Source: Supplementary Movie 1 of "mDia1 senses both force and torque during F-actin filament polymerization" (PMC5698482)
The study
The authors use transverse magnetic tweezers to pull on single actin filaments whose barbed end is held by the formin mDia1, and test how mechanical conditions affect filament polymerization. This is done with purified proteins (rabbit muscle actin, mDia1ΔN3), without cells and without profilin.

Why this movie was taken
It is a sample recording of the assay. A phalloidin-stabilized seed filament is held at its barbed end by GST-mDia1ΔN3, fixed to the coverslip through anti-GST and protein A. Streptavidin-coated superparamagnetic beads bind biotinylated actin near the other end. Here three beads are on one filament, so the force is three times that on one bead. Magnets pull at 6–10° above the surface; the assay uses 500 nM G-actin. The filament is not labelled for view here; bead position along the force direction is the readout of its length. In these experiments the stage could be moved to recentre a bead. Single grey-scale panel, clock 0 to 37 s, 373 frames, scale bar 5 µm. Bead size (1 or 2.8 µm) and force values for this clip are not given in the main text.

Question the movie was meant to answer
How does the position of the tethered beads behave over time under magnetic force?

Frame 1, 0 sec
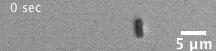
An mDia1 formin dimer, fixed to the coverslip, holds the barbed end of one actin filament while magnets pull on three beads bound to biotinylated actin near the other end. The formin's two FH2 domains encircle the barbed end. In other work they step onto each incoming subunit, so the end keeps growing without being released. Because the formin is anchored here, every subunit added at the surface should push the older filament, and its beads, outward by about 2.7 nm. With no profilin, the FH1 domains cannot deliver profilin-actin, so subunits must bind the end directly from the G-actin pool. The pull bears on the formin–actin junction and may change how readily the FH2 ring opens to accept a subunit. mDia1 in cells probably feels similar tension when its filaments are pulled by myosin.

At time zero the three beads sit together as one dark, elongated cluster about 4 µm long, which fits 1 µm beads better than 2.8 µm ones. The filament and formin give no contrast, so the tether is inferred. One frame cannot show whether the filament is growing or even which way it is pulled; steady bead travel along the force axis would indicate elongation, whereas a sudden escape would suggest detachment or breakage.

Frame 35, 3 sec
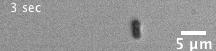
The anchored formin's filament appears to be lengthening under tension: the three beads moved together along one direction, roughly across their chain, by about 0.57 µm in 3.4 s. The travel was gradual, with no large jump or recoil, so nothing suggests detachment or breakage. If all of it is insertion at the FH2 ring, mDia1 added about 210 subunits, near 60 per second. In other work a free barbed end in 500 nM actin adds only about 5 per second, and an mDia1-bound end is already open about 95% of the time (PMC6056239). Holding the ring open therefore cannot by itself explain this speed; either force also helps subunit capture, or part of the motion is not growth. Tether straightening or anchor creep could contribute. Slow stage drift is less likely, because surface-stuck beads in companion recordings of this assay shifted only about 0.1 µm in half a minute.

That much growth means seven or eight helical turns between filament and FH2 ring. The bead chain kept its projected length and orientation, so the beads show no sign of turning with the filament. The magnetic field probably aligns them, leaving the twist to be relieved elsewhere, perhaps at the formin's flexible anchor.

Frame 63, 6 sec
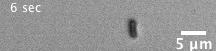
The tether keeps lengthening, and the formin appears to hold on while adding actin: the three beads moved about another 0.67 µm the same way in 2.8 s, in small steps with no lasting stall or recoil. FH2 processivity would give such gradual travel, with one FH2 domain keeping its grip while the other steps onto the new subunit. Continued travel makes simple straightening of a slack tether less likely, though slow sliding of the anchor remains possible.

Read entirely as growth, this is about 250 subunits, or nearly 90 per second, faster than the 60 or so before. With the G-actin pool and the pull probably unchanged, some unevenness in the motion rather than a true change in subunit supply seems more likely. At either speed a further effect of force on subunit capture, or motion that is not growth, would be needed. The bead chain again did not visibly rotate, so a further nine or so turns of twist must escape elsewhere if growth is real.

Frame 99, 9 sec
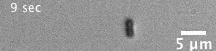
The formin keeps its processive grip and the tether keeps lengthening: the three beads moved together a further 0.66 µm in the same direction in 3.6 s, with no recoil or escape. Read as growth, that is about 240 subunits, nearly 70 per second, making roughly 1.9 µm and 700 subunits since the start. The advance paused briefly near 7 s, and the beads also shifted sideways by about 0.3 µm between roughly 7.5 and 8 s without leaving their forward course.

The rate still shows no steady decline. A slack or stretching tether should slow as it tightens, but a single barbed end hardly depletes the G-actin pool and the magnetic pull changes little over microns, so polymerization can hold its average rate. Steady creep of an attachment would look the same.

If the filament is growing, it has passed about 26 helical turns through the FH2 ring. Twist trapped between locked ends should increasingly oppose insertion, yet travel resumes after the pause and the bead chain keeps its orientation, so the torque may be escaping, perhaps by swivelling at the antibody-held formin or at a bead linkage.

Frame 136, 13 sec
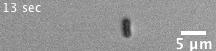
MDia1 still holds its filament, and the tether continues to lengthen a little more slowly: the three beads advanced together another 0.56 µm in the same direction in 3.7 s, without recoil or escape. Read as growth, that is about 210 subunits, or nearly 60 per second. The advance was uneven, with hardly any in the first half-second and the quickest stretch, nearly 0.2 µm, at the end. FH2 switching between open and closed states could cause this, but each change is close to the position noise, and mDia1 spends most of its time open in other work (PMC6056239), so I would not infer gating.

Overall, about 2.5 µm in 13.5 s averages near 70 subunits per second. Even that needs an on-rate around 140 per µM per second, over ten times a free end's rate and hard to reach by diffusion without profilin. Growth alone therefore probably does not explain all the travel. A sliding anchor is a serious alternative; stage motion is a weaker one, since stuck beads in companion recordings of this assay hardly moved.

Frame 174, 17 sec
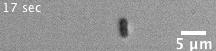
The tether is still holding and lengthening at about the same average pace: the three beads moved together a further 0.6 µm or so in the same direction over nearly 4 s, without recoil or escape. Read as growth, that is about 220 subunits, or nearly 60 per second. Progress was slow for the first second or so, then steadier, but the difference is too small to call FH2 gating.

This slow travel says something about the restraint. Beads pulled freely through water by even 1 pN should move tens of microns per second, so something is still holding them, plausibly the formin grip. Elastic stretch is an unlikely explanation, because actin filaments are so stiff that piconewton forces extend them by only nanometres. Real insertion, slow slippage at an attachment and stage motion therefore remain. The total, about 3 µm, would mean over 40 helical turns, yet the bead chain still keeps nearly the same orientation.

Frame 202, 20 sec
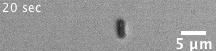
The tether still holds under load and is still lengthening: the three beads moved together a further 0.55 µm in the same direction in 2.8 s, with no recoil or escape. They barely advanced for about the first half-second, then travelled fairly steadily. Read as growth, that is about 200 subunits, or roughly 70 per second, close to the average since the start. Accumulated torque is therefore not visibly slowing insertion, and the beads again moved after a near-pause while their chain kept its orientation.

If the total of about 3.6 µm is growth, some 1,300 new subunits now lie between the formin and the phalloidin-stabilized seed. From known hydrolysis and phosphate-release rates, most would be ADP-Pi actin, a relatively stable state, so this segment could carry the pull without phalloidin. Attachment slippage remains possible.

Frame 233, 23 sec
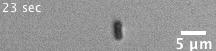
The anchored mDia1 still appears to hold its filament, and the tether keeps lengthening: the three beads advanced together about another 0.58 µm in the same direction in 3.1 s, with no recoil or escape. Read as growth, that is about 215 subunits, or roughly 70 per second. This pace matches the last interval, and torque shows no sign of stalling it.

The beads also moved sideways, by about 0.4 µm, drifting fairly steadily over the last second or so. Earlier sideways wander had a spread of only about 0.1 µm. On a tether several microns long, a wander that small implies a pull of at least a piconewton or so, under which the beads should swing back within a few tenths of a second. Thermal motion is therefore an unlikely cause of this slower displacement. Flow, a small stage shift or a change at an attachment could have produced it. The forward travel did not change with it, so it says little about FH2 insertion.

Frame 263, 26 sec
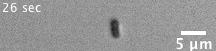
The formin-held tether continues to bear the load and lengthen, but its behaviour changes near the end of this interval. The three beads advanced together about 0.6 µm in the same direction, roughly half of it gradually over the first 2.5 s and half in the last half-second, beginning with a step of about 0.15 µm near 25.9 s. There was no recoil or escape.

Read as growth, the slow part is about 40 subunits per second and the final part well over 200. FH2 stepping is unlikely to accelerate that abruptly, since subunits still have to arrive by diffusion from the same dilute G-actin pool. A brief slip at an attachment or a change in the pull is more plausible.

At the same moment the bead chain tilted by about one degree, from roughly 5 to 6 degrees, and held it. A sideways stage shift would not tilt the beads, whereas a changed magnetic field or a rearranged bead attachment could; which one is a guess. One degree is far too little to show filament twist turning the chain. The beads also moved back sideways by about 0.3 µm. Swinging on a micron-scale taut tether would foreshorten it by only tens of nanometres, so it cannot account for the forward step.

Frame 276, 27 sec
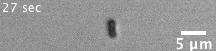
The tether still holds under the pull, but it has sped up beyond what formin-driven growth can plausibly supply. The three beads advanced together about 0.6 µm in the same direction in 1.3 s, between two and three times the earlier average, without recoil or escape.

This fast phase was spread over several small steps, about half of it in the first half-second. It follows directly on the step near 26 s, so that step began a lasting change rather than being an isolated slip.

Read as growth, this is roughly 170 subunits per second, an on-rate above 300 per µM per second. Surface-held mDia1 adds only about 35 subunits per second even with 1 µM actin and profilin (PMC6689027), so FH2 insertion alone cannot easily account for it. A yielding anchor or bead attachment could add to real elongation. Perfectly uniform drift is now unlikely. The chain keeps the slightly steeper tilt it took on near 26 s and shifted little sideways, so swinging or turning with the filament cannot explain the advance, but the field or the bead attachments may have changed when the speed did.

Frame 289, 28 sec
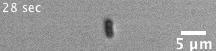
The filament is still held against the pull, and the fast phase continues: the three beads advanced together about another 0.55 µm in the same direction in little more than a second. This advance was spread over the whole interval in small steps, with no dominant jump, recoil or escape.

Read as growth, that is about 200 subunits, at roughly 150–170 per second, the same as just before and still too fast for direct capture from 500 nM G-actin to explain easily. I had suggested a brief slip or a yielding attachment. A single yielding protein link now looks less likely, because unfolding protein A, antibody or formin would give tens of nanometres, whereas this phase has covered more than a micron. Continuous sliding of the anchor or the beads, or stage motion, could still add to real insertion by mDia1. The chain kept its orientation and barely moved sideways, so the tether shows no new sign of twisting or swinging.

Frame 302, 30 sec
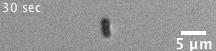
The restraint still holds and the fast phase persists: the three beads advanced together about another 0.6 µm in the same direction in a little over a second, without recoil or escape. They barely moved for the first few tenths of a second, then travelled fairly evenly.

Read as growth, that is around 170 subunits per second, so the speed-up has now lasted almost 4 s. The pull should be nearly constant over these few microns because the magnets are far away by comparison, so changing load on FH2 is an unlikely cause. A lasting switch in how mDia1 admits subunits is conceivable, but faster gating cannot exceed diffusional supply from 500 nM G-actin; sliding or stage motion added to growth is still easier to reconcile with this speed.

A tether lengthening at 6–10° should also lift the beads, but only by about 0.1 µm here, too little for their focus to reveal. The chain kept its tilt.

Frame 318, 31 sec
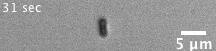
The filament stays held under load, and the fast phase goes on at nearly the same pace. The three beads advanced together about another 0.6 µm in the same direction in roughly a second and a half, fairly evenly, with no stall, recoil or escape.

Read as growth, that is about 150 subunits per second, still too fast for FH2 to capture easily from 500 nM G-actin. A small sideways excursion came and went, so it is not a change in the tether.

The higher speed should not have relieved the formin. Viscous drag on beads moving at 0.4 µm per second is only about 0.01 pN, so if the pull is in piconewtons, nearly all of it still reaches the anchor. Growth at this rate would spin the filament five or six turns per second, which costs little torque if a link swivels. The chain kept its orientation, so the beads are not visibly spinning with it.

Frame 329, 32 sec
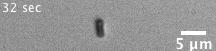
The filament is still held under load and the fast phase continues, perhaps slightly faster. The three beads advanced together about another 0.6 µm in the same direction in 1.1 s, without stall, recoil or escape. They moved fairly gradually, with the quickest advance in the last two tenths of a second. Read as growth, that is about 230 subunits, near 210 per second. FH2 still cannot easily capture subunits that fast from 500 nM G-actin.

The fast phase has now covered about 3.3 µm, which narrows the alternatives. I had allowed sliding of the beads, but biotin–streptavidin bonds to fixed actin subunits should hold or break rather than let beads glide for microns. An anchor creeping over the coated glass therefore fits better as an addition to real insertion by mDia1. Stage motion fits less well: in a companion recording of this assay, a tethered bead made a comparable speed-up while beads stuck to the surface beside it stayed in place. The chain kept its orientation, so there is no sign that one bead has detached or that filament twist is turning them.

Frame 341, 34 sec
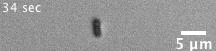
The formin–actin link still holds under load and the fast phase continues. The three beads advanced together about another 0.6 µm in the same direction in 1.2 s, slowly at first and then faster, without stall, recoil or escape. Read as growth, that is about 220 subunits, near 180 per second. The unevenness is small and no evidence of FH2 gating, and the rate remains hard to supply from 500 nM G-actin alone.

Total travel is now about 8.4 µm. If it were all insertion, mDia1 would have stepped onto about 3,100 subunits without letting go. In other work mDia1's hold depends strongly on salt and profilin: without profilin, in 1 µM actin and 100 mM KCl, filaments grew to only about 0.65 µm on average before release, and piconewton tension speeds release by orders of magnitude (PMC5969902). Conditions here may be gentler, but a loaded run this long without profilin would be unusual, which weakens the reading that all the travel is growth. A creeping anchor would need far fewer FH2 steps. The chain kept its tilt, although 8 µm of growth would require over 100 filament turns.

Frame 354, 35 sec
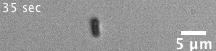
The formin–actin link still holds under load, but the fast phase stops partway through this interval. The three beads advanced together only about 0.3 µm in the same direction in 1.3 s, without recoil or escape. The fast pace lasted until about 34.4 s; after a near-pause of a few tenths of a second, the beads went on at roughly 0.17 µm per second. Read as growth, that last stretch is near 65 subunits per second, down from 150–210 and back to the pace before 26 s.

Neither the G-actin pool nor the distance to the magnets should change this quickly, so supply and position-dependent load are unlikely causes. Trapped twist could slow FH2 insertion, but the return to the earlier pace and the unchanged chain tilt give no support for a torque stall. An anchor creeping over uneven coating, now catching better, would fit. A shift in mDia1 gating could contribute, although even the slower rate remains hard to supply from 500 nM G-actin.

The tilt did not return to its earlier value with the speed, so whatever tilted the beads near 26 s was not by itself enough to keep them moving fast. One second is too short to show whether the slower pace would last.

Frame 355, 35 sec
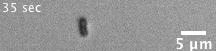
The slow lengthening has given way to a sudden jump, probably because the tether's hold on the surface failed. All three beads moved about 2.4 µm within a tenth of a second, still outward along the pulling axis. Read as growth, that is about 900 subunits, so FH2 insertion cannot explain it. The speed, at least 24 µm per second, is some fifty times the fast phase and of the order expected for beads pulled freely through water by about a piconewton.

The chain stayed intact and kept its tilt, so this is not the loss of one bead. The likely failure points lie below the beads: FH2 releasing the barbed end, the antibody anchor letting go, or the newly grown filament, which lacks phalloidin, snapping. In other work piconewton tension hastens formin release by orders of magnitude (PMC5969902), but these frames cannot say which link failed.

A stage move could also give such a jump, though this one carried the beads away from mid-view, unlike recentring. An anchor that slipped and caught again is possible too. Freed beads should keep racing outward, whereas renewed slow travel would mean the tether survived.

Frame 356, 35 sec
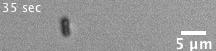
The tether has almost certainly failed: the pull now carries the beads freely instead of loading the formin–actin junction. All three advanced together another 3.5 µm the same way in the next tenth of a second. With the previous jump, that is nearly 6 µm in about 0.2 s, and the speed of some 35 µm per second is more than seventy times the fast phase. Bead position therefore no longer reports FH2 insertion. A slip and re-catch now looks unlikely, though rapid stage motion is not strictly excluded.

Freed beads move at the speed where drag balances the pull. For three 1 µm beads near glass, 35 µm per second implies a total pull of about a piconewton. The earlier slow travel, at well under 1 µm per second, was therefore restrained.

The chain kept its tilt after losing its tether, so field alignment rather than the tether probably sets it. Tilt is therefore poor evidence about filament torque. Formin release, anchor detachment and filament breakage remain indistinguishable.

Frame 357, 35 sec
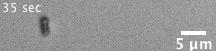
The freed beads keep running with the magnetic pull, so the formin–actin junction is no longer under load. All three advanced together about another 4.2 µm the same way in a tenth of a second, with no slowing or recoil. That makes roughly 10 µm in 0.3 s, which is equivalent to more than 3,500 subunits and far beyond any FH2 insertion rate. A re-caught anchor is now very unlikely.

Their cores have also grown steadily paler since the jump began, after staying unchanged throughout the slow travel. This suggests a change in height: released beads pulled at 6–10° should rise 1–2 µm over this distance, whereas a sideways stage move would not lift them. Motion during the exposure could contribute.

By drag, a speed near 40 µm per second corresponds to a total pull of about 1 pN or a little more. The three beads remain together, probably held by their magnetic attraction and any filament they still carry. Whether FH2, the anchor or the filament failed remains unknown.

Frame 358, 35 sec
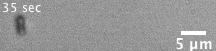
The filament's surface tether remains broken, and the magnets are still sweeping the beads away, so their motion says nothing about FH2 insertion. All three beads advanced together another 4.8 µm or so the same way, making nearly 15 µm in about 0.4 s, with no recoil or re-catch.

The four equally timed advances grew from about 2.4 to 4.8 µm, so the beads are speeding up, from 24 to nearly 50 µm per second; the first may be short because release came partway through it. Inertia is negligible at this scale, so drag must be falling or force rising. Lift away from the glass would reduce wall drag, and the bead images, paler still with more open cores, fit a continuing rise.

At this speed, drag on three 1 µm beads corresponds to a total pull of about 1–2 pN. Much of that load presumably rested on the formin–actin junction before the failure, and tension of this size hastens mDia1 release in other work (PMC5969902). Which link failed is still undetermined.

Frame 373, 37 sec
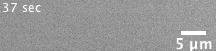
The formin-held filament no longer has its beads, so the assay has ended: all three left the field in the direction of pull within about a tenth of a second and did not return by 37 s. They needed to cover only about 5 µm to clear it, so such a quick exit fits free beads at nearly 50 µm per second, and supports a pull of around one to two piconewtons.

No bead remained behind or was re-caught, consistent with one shared tether failing below all three. The fate of mDia1 is unseen: it may sit empty on the glass, hold an invisible stub that keeps growing without load, or have left with the filament. In other work most surface-anchored mDia1 stays behind after tension has pulled its filament away and can nucleate again (PMC5969902).

Overall, the beads crept outward about 8.7 µm over 35 s, equivalent to about 90 subunits per second, then escaped. Load-bearing attachment is well supported; that all the creep was FH2-driven insertion is not, given 500 nM G-actin without profilin.

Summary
Surface-anchored mDia1 holds the barbed end of one actin filament while magnets pull on three beads bound near its other end. In other work, its FH2 domains add subunits without releasing the end, so growth should push the beads outward while the formin bears the load. The tether held for about 35 s. From 0 to about 26 s the beads crept together in one direction at about 0.18 µm/s, equivalent to roughly 65 subunits per second if all growth. At about 25.9 s a small forward step began a phase two and a half times faster, 0.45 µm/s, and the bead chain tilted by about one degree and stayed so. From about 34.4 s the pace fell back to its earlier value. Total creep was about 8.7 µm. Near 35.4 s the beads broke away, racing nearly 15 µm in 0.4 s at up to almost 50 µm/s, and left the field. That speed implies a pull of about 1–2 pN. The restraint had failed, but the formin grip, the antibody anchor and the filament are all possible break points. FH2-driven insertion may explain some of the creep, but probably not all.

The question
Under magnetic force, the tethered beads move together, slowly and persistently outward, then escape abruptly. The frames at 0, 17, 28 and 35 s show the advance, by about 3.0, 2.9 and 2.8 µm over successively shorter intervals, without visible recoil. The later frames within second 35 show the escape, and 37 s shows the empty field. The movie answers clearly how bead position behaves, but only partly what that means. Processive elongation by mDia1 fits the direction and persistence. However, the filament is unseen, there is no bead stuck to the surface for reference and no unforced control, and anchor creep could contribute. Stage drift is unlikely to explain it: in two companion recordings, stuck beads shifted by only about 0.1 µm or less while the tethered bead crept outward. One force on one tether cannot show that force changes polymerization.

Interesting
1. The creep sped up abruptly near 26 s and slowed again a second before escape. mDia1 could have changed how readily it admits actin, an anchor could have begun to slide, or the field could have shifted, which the small tilt would fit. I am confident of the speed-up, not its cause. In one companion recording a single tethered bead also sped up, from about 0.02 to over 0.2 µm/s, before escaping, so such changes need not come from the stage. Repeats without G-actin, with surface-fixed reference beads, would separate growth from sliding.

2. Creep exceeded what direct capture from 500 nM G-actin should supply: even 65 subunits per second needs over ten times a free barbed end's on-rate, and mDia1 ends are already mostly open (PMC6056239). Surface-held mDia1 adds only about 35 per second even with 1 µM actin and profilin (PMC6689027). Force might enhance capture, or the creep is partly not growth. I favour the latter moderately. Labelled G-actin and a concentration series would measure true insertion.

3. Apparent growth would require over 100 filament turns, with no torque stall evident. Force is reported to speed mDia1 only when the filament is free to rotate (PMC6056239), so a link may swivel here, or growth was smaller. I am unsure, because the chain kept its tilt even when freed, so tilt does not report torque. The companion recording with biotin-held formin crept at only about 0.01 µm/s, which could reflect blocked rotation, but other conditions may differ. Rotation markers on the filament, with swivelling versus rigid anchors, would test this; labelled formin and actin would also show which link broke.

